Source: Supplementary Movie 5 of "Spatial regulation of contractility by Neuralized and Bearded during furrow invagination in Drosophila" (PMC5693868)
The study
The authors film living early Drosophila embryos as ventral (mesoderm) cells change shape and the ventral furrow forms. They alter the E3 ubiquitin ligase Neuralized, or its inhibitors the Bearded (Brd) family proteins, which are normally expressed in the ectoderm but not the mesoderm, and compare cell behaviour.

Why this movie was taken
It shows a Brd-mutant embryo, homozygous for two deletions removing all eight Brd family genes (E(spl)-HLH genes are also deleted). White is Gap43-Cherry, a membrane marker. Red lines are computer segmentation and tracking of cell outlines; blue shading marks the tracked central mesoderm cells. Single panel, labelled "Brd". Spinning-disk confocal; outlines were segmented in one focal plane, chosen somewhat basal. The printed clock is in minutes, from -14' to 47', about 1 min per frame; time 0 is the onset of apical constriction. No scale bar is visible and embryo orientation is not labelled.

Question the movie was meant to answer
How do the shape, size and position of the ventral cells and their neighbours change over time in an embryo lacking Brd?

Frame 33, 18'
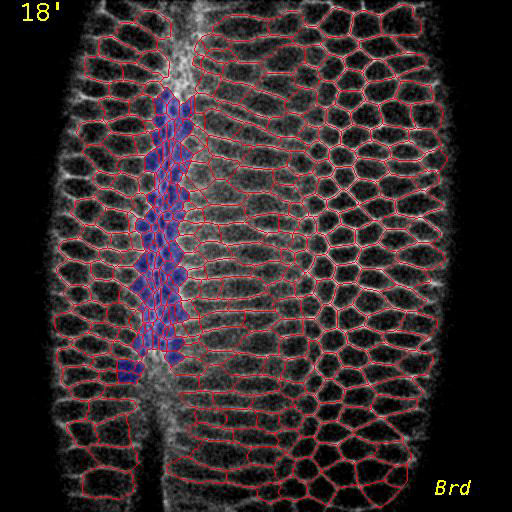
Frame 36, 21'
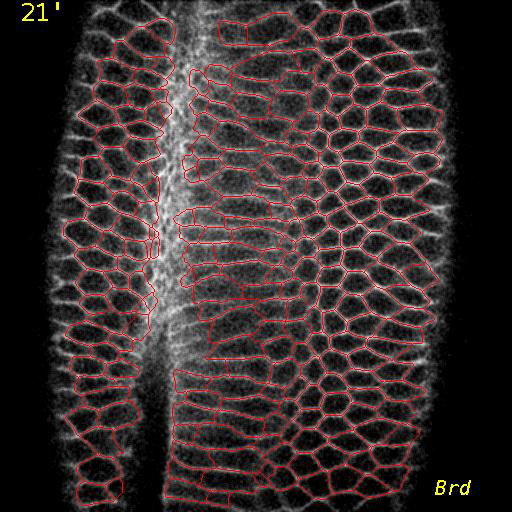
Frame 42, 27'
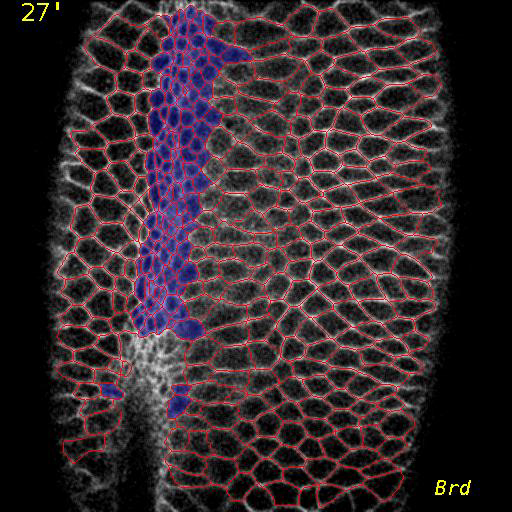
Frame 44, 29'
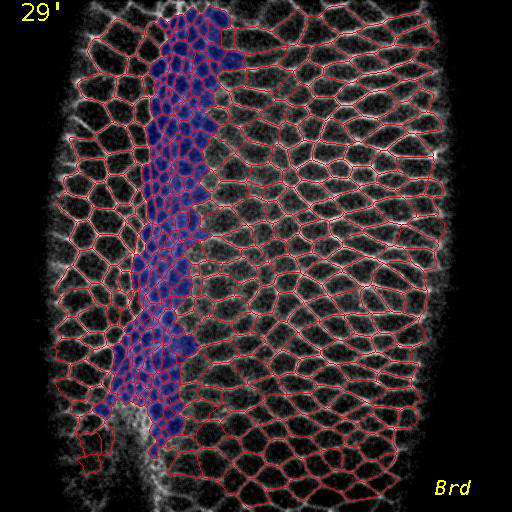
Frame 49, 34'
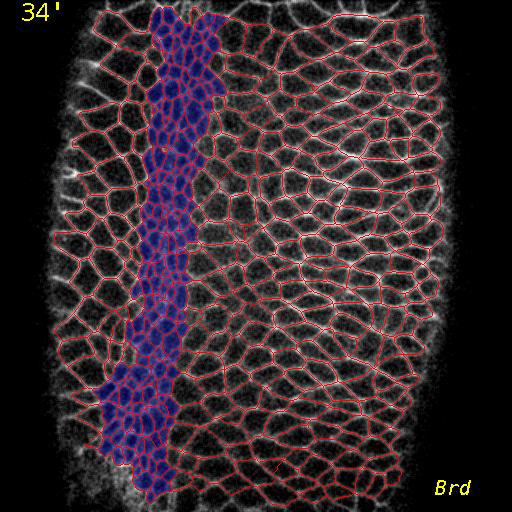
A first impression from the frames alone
The furrow reverses just as the sheet starts to lengthen, so germband extension may itself help flatten it. Groove advance stops at about 21-23' and the mesoderm re-emerges from 24', while lengthwise sliding of the flank begins at about 22'. In normal embryos the mesoderm is internalised before extension is well under way. Here a late, shallow fold meets extension half-formed. Stretch along the embryo could pull the groove open lengthwise, or change the tension around it, without any special ectodermal resistance to the inward pull. This alternative to ectodermal apical contraction is not tested by the movie. The groove persists longest at the end where the tissue moves fastest, which argues against a simple version of it.

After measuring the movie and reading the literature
Furrow reversal and body lengthening start together
In one fly embryo lacking Brd, the half-formed ventral fold stops deepening within a couple of minutes of the tissue starting to lengthen, but in two other embryos whose folds also reopen the lengthening starts many minutes earlier, so it is unlikely to be the trigger by itself.

The needed test, blocking extension in Brd mutants, cannot be done with these movies, and the timing rests on one Brd embryo: the Brd panel of Movie 8 is the same animal and the other Brd embryo is filmed from the side.

In that embryo the reader's timing holds to within a minute or two. The groove stops advancing at 20', holds to 23' and retreats from 24'; mesoderm is tracked again from 25'. Sustained lengthwise stretching begins at 20.5-21.5', after a brief weaker rise at 15.5-16.5'. The DV-stretched neighbour rows start shortening at about 5% per minute at 20.5'. Which change leads is not resolved. The flanks never move apart; closing only slows. About two thirds of the late groove retreat at the bottom is tissue carried down the frame.

Does extension flatten the fold? Two of two independent Tom>RhoV14 embryos, which also unfold, argue against it as a trigger. Both lengthen from about 18-21', while their grooves go on deepening or opening to about 24-28'; reopening follows at about 32-40' in one and about 42' in the other. Their folds are deeper than in Brd when extension starts, and a delayed effect is not excluded. In the one ventral wild-type embryo (shown in both Movies 1 and 8), the same pair of changes occurs as the furrow closes, and it stays shut. The pairing looks like the normal end of the mesoderm's pull, about ten minutes late in Brd. One Brd embryo with ectodermal myosin reduced extends fast without reopening, but its fold was already deep by 14', so it fits a race between folding and extension equally well. I withdrew Movie 7 as evidence because its lengthwise strain is unreliable.

The authors' explanation is not proved by timing either: in this embryo myosin contrast rises at 22-24', after the groove stops, and one of their three Brd embryos rises late. Their genetics carry that case.

The figures and passages opened do not time or test extension; the in silico model is a cross-section without a lengthwise axis. Overlap and coupling of invagination and extension are published for wild type and twist embryos. I found no report of extension reopening a furrow. What remains is a modest, testable idea from one embryo, with the cause untested.

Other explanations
(a) Extension opens a late, shallow fold. For: onsets within 1-2 min in this embryo; AP stretch briefly positive before the stop; the Mbs-rescued embryo folds early (deep by 14') and extends only from about 20.5', as a race predicts, so it does NOT test a half-formed fold even though it stays shut at 3-4.6 %/min. Against: 2 of 2 Tom>RhoV14 embryos. In Movie 9 the groove keeps darkening to about 26-28' with AP stretch at 0.4-1.8 %/min; in Movie 8 the gap goes from partly open at 18' to open along its length by 24' with 0.4-0.8 %/min. Limits: RhoV14 folds are deeper than Brd when extension starts, genotype differs, AP rates at equal times are somewhat lower in Movie 8, and reopening in Movie 9 follows the peak AP rate (2-3 %/min at 27-33'), so a delayed effect is not excluded. About 15% as a substantial contributor.
(b) Loss of ventral pull lets AP stretch start (reverse order). For: AP shortening during invagination switches off at the end of pull in wild type and Brd. About 35% for the coupling of onsets; compatible with the main view.
(c) Mesoderm-intrinsic failure (slow constriction in 3 of 3 Brd embryos, Supp Fig 8a; E(spl) also deleted). Mbs rescue argues against it as sole cause; not testable here.
(d) Advection/optics: explains about two thirds of the late bottom retreat only.

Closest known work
Nearest: PMC11081494 (Lye 2024; opened in passages): mesoderm invagination overlaps germband extension and pulls on it; AP cell elongation is higher in twist mutants. Same: the two movements overlap and are coupled. Differs: influence runs from mesoderm to extension; no reopening fold. PMC5693868 (source; opened): same unfolding, no extension timing. PMC9081377 (opened in passages): ectodermal resistance can block invagination, citing the source. Abstract/opening only: PMC8896829 (early, not late, actomyosin loss relaxes the furrow), PMC12527948 (extension plus mitotic domains compress the head-trunk boundary), PMC4636290 (posterior pull stretches cells). Left as new: minute-scale timing of AP and DV strain against furrow reversal in one Brd embryo.

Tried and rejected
Movie 8 Brd as replicate (same embryo) and Movie 8 wild type as a second control (same embryo as Movie 1). sna>BrdR and mat>m+Tom as late-furrow tests: AP strain negative or near zero at 15-30' where the test would apply. Movie 7 Brd: first read as DV release with no AP stretch; on bootstrap, DV shortening is already present at 15-18' (-1.2 [-2.0,-0.3]) and AP blocks swing between -0.55 and +0.55 with intervals excluding zero in both directions, so the AP estimate is not reliable there and wild-type Movie 7 AP is also low to 27'. I no longer count it as evidence. Automatic groove darkness in Movie 8 RhoV14 was flat because the search window included background; the frames were read by eye instead. A 9-px flow search saturated and was redone at 20 px. Blue-area onset depends on the tracker.

